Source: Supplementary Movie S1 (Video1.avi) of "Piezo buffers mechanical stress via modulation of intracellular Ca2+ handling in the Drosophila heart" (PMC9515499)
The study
The authors use semi-intact adult flies, with the beating tube-shaped heart exposed in saline, to test whether Piezo takes part in the heart's response to mechanical stress. One stress is hypotonic solution (172 mOsm, against 311 mOsm isotonic), which swells cells and stretches their membranes.

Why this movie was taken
It is the control (w1118) in the hypotonic stress test, to be compared with Piezo knockout hearts. Single greyscale panel; no fluorescent marker is described for this test. Heart wall movement was recorded with a 40x water-dipping objective at 200 frames per second, usually in 3-day-old adults; the methods give 5 min in hypotonic solution before analysis. The frame interval of this file and any solution change within it are not stated. Scale bar 50 µm.

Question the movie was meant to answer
How does the heart wall move under hypotonic stress, and does the beating pattern change?

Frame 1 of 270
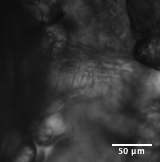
The adult fly heart is a muscular tube with a wall one cell thick. Its cardiomyocytes carry mostly circumferential myofibrils that squeeze haemolymph along the lumen, while a ventral layer of longitudinal muscle underlies the tube and alary muscles tether it to the body wall. In other work, the beat is shown to be myogenic: calcium enters and is released from the sarcoplasmic reticulum, the myofibrils shorten, then calcium is pumped back and the wall relaxes. Dissection leaves this heart beating without central nervous input.

Hypotonic saline drives water into the cardiomyocytes, stretching their membranes. Piezo, a stretch-gated cation channel, could turn that tension into a calcium signal; the test is whether the wall keeps its rhythm and relaxation under this load, and whether that needs Piezo. This is probably the control heart.

Here the heart wall lies across the middle of the field, roughly 60–70 µm wide if I read its edges correctly. Fine ridges crossing it are probably circumferential myofibrils or folds of the wall, and strands along its margin may be longitudinal or alary fibres. Rounded cells beside it could be pericardial cells or fat body. The tissue looks intact, but one unlabelled frame cannot reveal beat phase, swelling or whether hypotonic saline is already present.

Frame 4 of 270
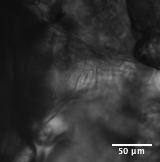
The cardiomyocytes along the middle of the tube have probably just finished shortening. In the first step the wall there narrows sharply, and unequally: its lower edge jumps inward by more than 10 µm, while the upper edge moves only 2–3 µm. The movement then reverses. By frame 4 the lower edge has already crept a few micrometres outward again, as expected if the myofibrils have passed their peak force and calcium is falling. Calcium itself is not seen here.

The oblique strands at the lower margin straighten, which suggests that they are tethers, probably alary fibres, being pulled taut; such stretch would store elastic force that helps reopen the tube. The ridges crossing the wall become longer and sharper, through folding of the wall or a shift in focus. The large rounded tissue nearby stays still, so this is local wall movement rather than drift of the preparation. One partial stroke cannot yet show rhythm or any effect of hypotonic stretch.

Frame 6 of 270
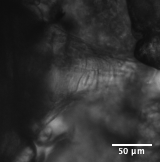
The tube wall keeps reopening slowly. The ridges and bright patches shift together by roughly 1.5 µm toward the large rounded tissue and about as far toward the lower margin, in two small steps of the same direction, and the lower edge moves outward about 2 µm. The middle stretch widens from about 30 to 33 µm. This fits early relaxation: calcium is probably being pumped back into the sarcoplasmic reticulum while the stretched tethers draw the wall outward.

Ridge spacing barely changes, so this stretch is mostly being carried along rather than lengthening itself. A neighbouring stretch of tube, the longitudinal ventral muscle or uneven tension in the tethers could be pulling it. Because the rounded tissue moves much less, drift of the whole preparation is a poor explanation.

The oblique strands stay straight, so they probably still carry load. Neither rhythm nor an effect of hypotonic stretch can be read yet.

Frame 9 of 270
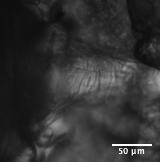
The cardiomyocytes are probably still relaxing and the tube is filling. The wall creeps a further 2 µm or so toward the lower margin in small steps, and the lower edge moves outward about 3 µm with it. The middle of the tube is now about 37 µm across, against about 30 µm in frame 4. The oblique strands, straight and taut before, now bow and spread slightly. If they are alary tethers, they are being unloaded as their stored stretch pulls the wall back; in other work, hearts without alary muscles in the pupa fail to open their lumen (PMC10744189).

The opening is lopsided. The upper edge moves outward by less than 1 µm along the middle and by about 2 µm nearer the end farthest from the rounded tissue, so the tube is also being pulled sideways. The ridges keep sliding toward the large rounded tissue, which stays still, and out-of-focus tissue below the heart moves the same way, so neighbouring muscle is probably also pulling. This slow movement does not yet tell us about hypotonic stress.

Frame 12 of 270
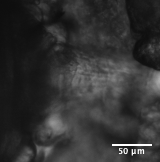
The heart muscle switches abruptly from slow filling to a fast stroke, probably the start of an active contraction. The wall does most of its moving in two steps, then slows. The ridges reverse direction and travel roughly 8–12 µm away from the large rounded tissue, which itself shifts by only about 1 µm. At the end of the tube farthest from that tissue, the bright wall narrows from about 30 µm in frame 10 to 20–22 µm: both flanks come inward there, and the oblique strands below are drawn toward the heart.

The middle stretch does the opposite. Its bright wall spreads on both sides, most at the lower edge, from about 37 to 48 µm. Fluid pushed out of the narrowing end could be distending it, or its ventral wall could be bulging toward the focal plane. The two stretches are therefore out of step, so breadth at one place does not give the phase of the whole tube.

The ridges and oblique strands blur, so the wall probably also moved in depth; their fading cannot by itself be read as relaxation.

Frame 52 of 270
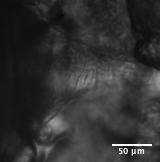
The heart muscle is beating in a repeatable cycle of about 12 frames: strokes begin after frames 9, 21, 33 and 45, and each brings the same displaced state seen in frame 12. The wall creeps slowly while the ridges lengthen and the lower margin moves outward, then jumps away from the large rounded tissue within a frame or two. It stays there for two or three frames and returns quickly. There is no obvious sustained contracture, loss of recoil or swelling over this short stretch.

The creep is probably late filling, and the jump is probably contraction at the end farthest from the rounded tissue, as calcium activates the myofibrils. The quick return is harder to place. In the latest beat, the middle stretch narrows from about 46 µm in frame 49 to 23–26 µm in the next two frames, while the far end begins to widen. It could be the wave of contraction reaching the middle, since adult fly heartbeats travel along the tube (PMC5362267), or recoil of the whole wall as the oblique tethers pull taut. Any Piezo contribution cannot be judged without an isotonic or knockout comparison.

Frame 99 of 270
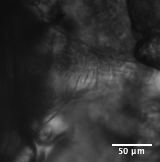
The heart muscle holds its rhythm and recovers fully after each beat. Strokes begin after frames 57, 69, 81 and 92, so cycles last 11–12 frames, almost as before, and at frame 99 the ridges and tethers return to within about 1 µm of where they were at frame 52. The order also repeats: slow outward creep of the lower wall, one abrupt stroke that draws the far end and its upper flank inward, a hold of about two frames, then a quick return. Pacemaking is therefore probably steady, and the cardiomyocytes clear calcium fast enough to relax between beats. No progressive dilation, contracture or pause shows in any of these beats.

If the file kept all 200 frames per second, this would mean about 17 beats per second, far above the 1–3 per second typical of young denervated fly hearts (PMC5459509). Frames were probably dropped, so beat rate cannot be read directly. Steady beating fits a heart coping with hypotonic stretch, but cannot show that Piezo is responsible.

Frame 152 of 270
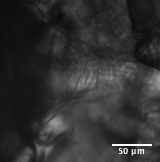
The heart muscle makes one abnormal beat and then goes on beating at slightly shorter intervals. A stroke starts on time after frame 115, but the end farthest from the large rounded tissue stays about 27–29 µm across, where other beats narrow it to about 20 µm. The middle stretch instead spreads on both sides, to about 50 µm, and bulges further than before. By frame 120 the wall returns straight to its late-filling position, without the usual narrowed state. The displacement lasts about four frames, as in other beats, so this looks like incomplete or wrongly ordered contraction rather than slow relaxation. Contraction starting elsewhere in the tube, or local conduction failure, could cause it.

The next stroke comes after frame 125 with the normal pattern, and intervals stay near 10 frames. In the latest cycle the ridges creep about 2.5 µm toward the rounded tissue by frame 145, jump back roughly 8 µm by frame 148, and mostly return by frame 151. Fine wrinkles running mostly along the tube replace the crosswise ridges during the hold; circumferential myofibrils would gather a shortening wall into such folds, although the ventral longitudinal layer could have come into focus. Ridges lie within about 1 µm of their frame-99 positions, so there is no lasting dilation or contracture. Neither the abnormal beat nor the shorter interval can yet be linked to hypotonic stress or Piezo.

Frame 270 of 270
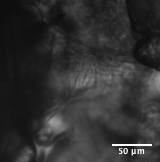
The heart muscle ends the movie beating in its usual pattern, and the last frame catches it partway through recovery. The interval had one more atypical beat: after frame 187 the far end again narrowed little, to about 26 µm, and the middle bulged on both sides, less strongly than at frames 116–119. Each later beat narrows the far end to about 20 µm again, at intervals of 10–12 frames, so the fault did not persist.

In the last cycle, from frame 262 to 265, the wall fills or is pulled outward slowly, carrying the ridges about 2.5 µm toward the large rounded tissue and about as far toward the lower margin. By frame 266 the stroke has come: the ridges jump back, giving way to fine lengthwise wrinkles, and the far end is drawn inward. The wall stays displaced through frame 268, then the ridges re-form and the oblique tethers sharpen and straighten.

The ridges in frame 270 sit 2–3 µm from their frame-152 positions because recovery is unfinished; at frame 260, the matching phase, they agree to within about 1 µm. The cardiomyocytes therefore show no measurable swelling, dilation or contracture. This fits tolerance of hypotonic stretch, but without isotonic recordings or comparison hearts of known genotype, the movie cannot assign that tolerance to Piezo.

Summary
The adult fly heart is a muscular tube one cell thick. In other work its beat is shown to be myogenic: calcium rises, myofibrils shorten, then calcium removal lets the wall relax. Here the wall beats 24 times in 270 frames. In most cycles it creeps toward the large rounded tissue and the lower margin, jumps back in one or two frames (as by frame 12), holds for two or three, then returns quickly.

During the jump the end of the tube farthest from the rounded tissue narrows from about 28–30 to 20 µm, while the middle stretch spreads from about 35 to 48 µm; the middle then narrows on the return. I read the jump as contraction at the far end and the creep as filling. Whether the return is contraction reaching the middle or recoil remains uncertain.

Cycles last about 12 frames until frame 81, then 11–12 until frame 115. The beat at frames 116–119 starts on time but lacks the far-end narrowing and bulges the middle instead; the beat after frame 187 is a milder version. Intervals are 10 frames for several beats after frame 115, then 10–12. Ridge positions recover at matching phases through frame 260; frame 270 is mid-recovery.

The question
The movie answers it partly. The wall moves in a slow-creep, fast-stroke cycle, with similar recovered positions in frames 99, 152 and 260, so the cardiomyocytes show no lasting contracture, dilation or visible swelling. The pattern is mostly regular but does change: two beats have the wrong shape, and intervals shorten by about a sixth after the first of them. No stroke is skipped. Whether hypotonic stretch causes these irregularities cannot be judged. There is no isotonic baseline, visible solution change or confirmed frame interval, and genotype is uncertain, so Piezo's role is not tested here. A companion movie shows a heart almost still for its first half before it beats with very small movements, but its genotype and solution are not stated in its frames, so it cannot serve as a comparison.

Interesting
1. In the beat at frames 116–119, and more weakly after frame 187, the far end fails to narrow while the middle bulges on both sides. The displacement lasts no longer than usual, so slow calcium clearance is unlikely. Contraction may have begun elsewhere in the tube or failed to reach the far end; adult fly hearts do reverse their direction of beating (PMC5362267). I am confident that the motion differs, but not of the cause; outside pulling could contribute. GCaMP imaging along the whole tube, with voltage recording, would test this.

2. Cycles shorten after the first abnormal beat and partly lengthen again toward the end. This could be a passing pacemaker response to stretch or calcium load. Confidence is low, because uneven frame sampling could mimic it. Long timestamped recordings through isotonic-to-hypotonic switches, in control and Piezo knockout hearts, would help.

3. The wall shifts sideways and lengthwise, and the oblique strands are drawn toward the heart in the stroke and slacken during filling. Alary tethers or longitudinal muscle may share the load and aid recoil. The coupled motion is clear; the strands' identity is only probable. Labelling these muscles separately, imaging in three dimensions and laser-cutting one tether would test it.

